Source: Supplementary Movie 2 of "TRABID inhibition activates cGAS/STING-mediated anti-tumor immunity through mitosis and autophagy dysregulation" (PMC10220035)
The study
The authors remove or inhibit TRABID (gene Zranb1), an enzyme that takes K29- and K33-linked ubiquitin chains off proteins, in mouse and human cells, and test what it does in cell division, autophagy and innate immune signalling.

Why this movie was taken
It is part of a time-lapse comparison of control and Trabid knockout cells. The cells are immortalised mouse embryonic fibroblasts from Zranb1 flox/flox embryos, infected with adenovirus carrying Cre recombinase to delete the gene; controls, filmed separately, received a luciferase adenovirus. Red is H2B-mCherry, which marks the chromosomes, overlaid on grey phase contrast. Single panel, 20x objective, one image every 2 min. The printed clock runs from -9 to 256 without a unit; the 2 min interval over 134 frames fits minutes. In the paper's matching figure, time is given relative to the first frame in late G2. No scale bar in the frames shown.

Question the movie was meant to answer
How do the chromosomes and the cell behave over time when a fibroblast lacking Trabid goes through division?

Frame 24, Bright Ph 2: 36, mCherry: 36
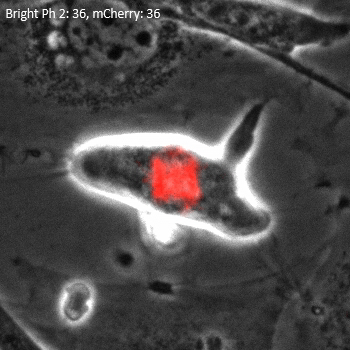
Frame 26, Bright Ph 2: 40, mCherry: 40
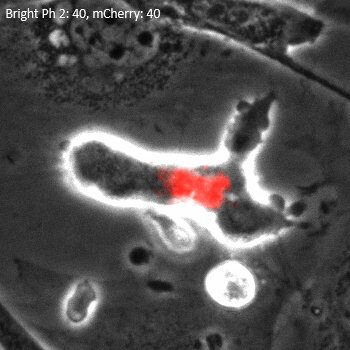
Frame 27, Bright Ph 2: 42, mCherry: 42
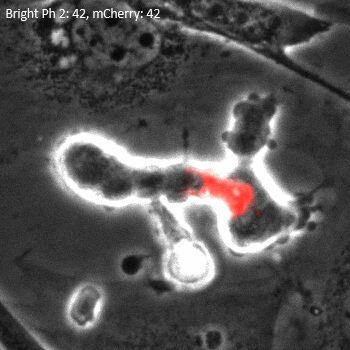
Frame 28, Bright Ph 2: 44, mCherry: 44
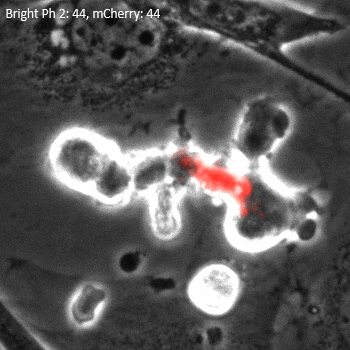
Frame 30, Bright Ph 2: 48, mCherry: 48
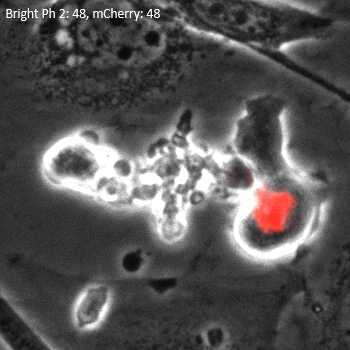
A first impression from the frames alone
Chromatin trapped beyond the waist appears to be drawn back through it within about 2 min. Seen: the mass is stretched into a rod with a hooked strand at 44 min and, per the earlier notes, split unequally across the waist at 46 min. By 48 min it is one compact mass with only a small remnant outside. Inference: this resembles elastic recoil of linked chromatids, or pressure-driven flow of cytoplasm carrying chromatin. The two predict different things. Recoil pulls chromatin independently of the cytoplasm, whereas flow carries granules along with it. I would not expect a closing furrow to let this much chromatin back through.

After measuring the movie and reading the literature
Unseparated chromosomes slip wholly into one cell half
In one filmed mouse cell lacking Trabid (1 of 2 such cells filmed), chromosomes that did not visibly separate ended almost entirely in one half of the cell, the last part passing a narrow neck between 46 and 48 minutes; they were not cut in two and rejoined.

The cause of this event was not tested and cannot be from this movie: there is no myosin, membrane, spindle or granule marker, and my attempt to measure lobe swelling failed. What follows rests on one cell, 1 of 2 knockout fibroblasts filmed.

The first reader saw chromatin split across a tight waist at 46 min and gathered on one side at 48 min. The core is real. About a third of the visible red area lies left of the waist in frame 29; in frame 30 the largest remnant is about 1.3% of the red signal. The left lobe stays free of glare in both frames, yet its red pixels fall from 96% to 6%. Halo or bleaching does not explain that, although a single plane cannot fully exclude overlap in height.

The split, however, is a display effect. The bright phase halo fills all three colours at the waist, leaving red no room to show. The source figure's red-only 46 min panel shows one continuous mass with a tapering tail.

The motion is uneven. The plate becomes a square block at 36 min without forming two sets. It moves right until 42 min, slips back about 7 px by 44 min, and then moves right strongly. In the last step the trailing end moves 46 px, the leading end 20 and the mean 27, against drift of about 3 px. Translation and shortening both contribute. The reversal spoke against my first account of steady movement, and I have lowered its probability. Pure recoil is also insufficient, because the leading end advances.

Meanwhile the middle of the cell narrows and blebs strongly. I infer that misplaced contraction displaced linked chromatin through a neck that was still open, helped by relaxation of the stretched mass, at about 60%. Later one nucleus holds about 99% of the detected red.

None of the four other movies repeats it: all form two masses, and the second knockout fibroblast only has a bridge that withdraws.

The paper shows this cell in Fig. 1a and labels it mis-segregation; a reviewer noted no anaphase. Supplementary Fig. 1 shows no such passage. The crossing is not described in the passages I read. LIS1-deficient fibroblasts are the nearest precedent: chromosome sets move back and forth, and one daughter may take both. Only the variant with an unsplit mass remains, in one cell, so interest is modest.

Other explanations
1. Mainly elastic recoil of linked chromatids anchored in the right lobe. FOR: trailing end +42 and +46 px in two steps; mask length about 83 to 49 px. AGAINST: the leading end advances too (+20), so something also carries the body. About 20% as main cause.
2. Pull by one spindle pole. FOR: final movement to one side. AGAINST: stretched both ways at 36 min, reversal at 42-44 min. Spindle not imaged, so untested. About 15%.
3. Nothing crossed; focus loss or halo only. FOR: the apparent gap is halo clipping. AGAINST: the left lobe is unglared in both frames, 96% then 6% red pixels. Single plane, so chromatin overlying the lobe at another height is not fully excluded. About 5%.

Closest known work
Nearest, PMC7112955 (opened by keyword): LIS1-mutant MEFs with hypercontractility, polar blebs and shape oscillation; chromosome sets move back and forth between daughters; in one example one daughter inherits both sets and the other is anucleate; cytokinesis uncoupled from segregation. Same: MEFs, misplaced contraction, wavering motion, all chromatin to one side. Differs: there the sets had separated; here no two sets form. Left as new: only this variant in one Trabid KO cell.
PMC11830093 (opened): SRBD1 loss, masses briefly pulled apart then collapsing together; no waist passage in the passages read.
PMC1820851 (opened): non-cleavable Rad21, cut telophases in fixed cells.
PMC3343085 (opened): persistent bridges, furrow regression hours later.
PMC8065111 (opened): polar blebbing and pressure equalisation in cytokinesis.

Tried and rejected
My first description, steady one-way movement with both edges always advancing, was rejected by a check: the mass reverses at 42-44 min. Lobe segmentation for cytoplasmic flow leaked. Total-red conservation across 46-48 min rejected because of clipping. Red channel alone is no help, since phase is in all channels. Drift as cause rejected, at most about 3 px per step. Searches; LIS1 was the best match.

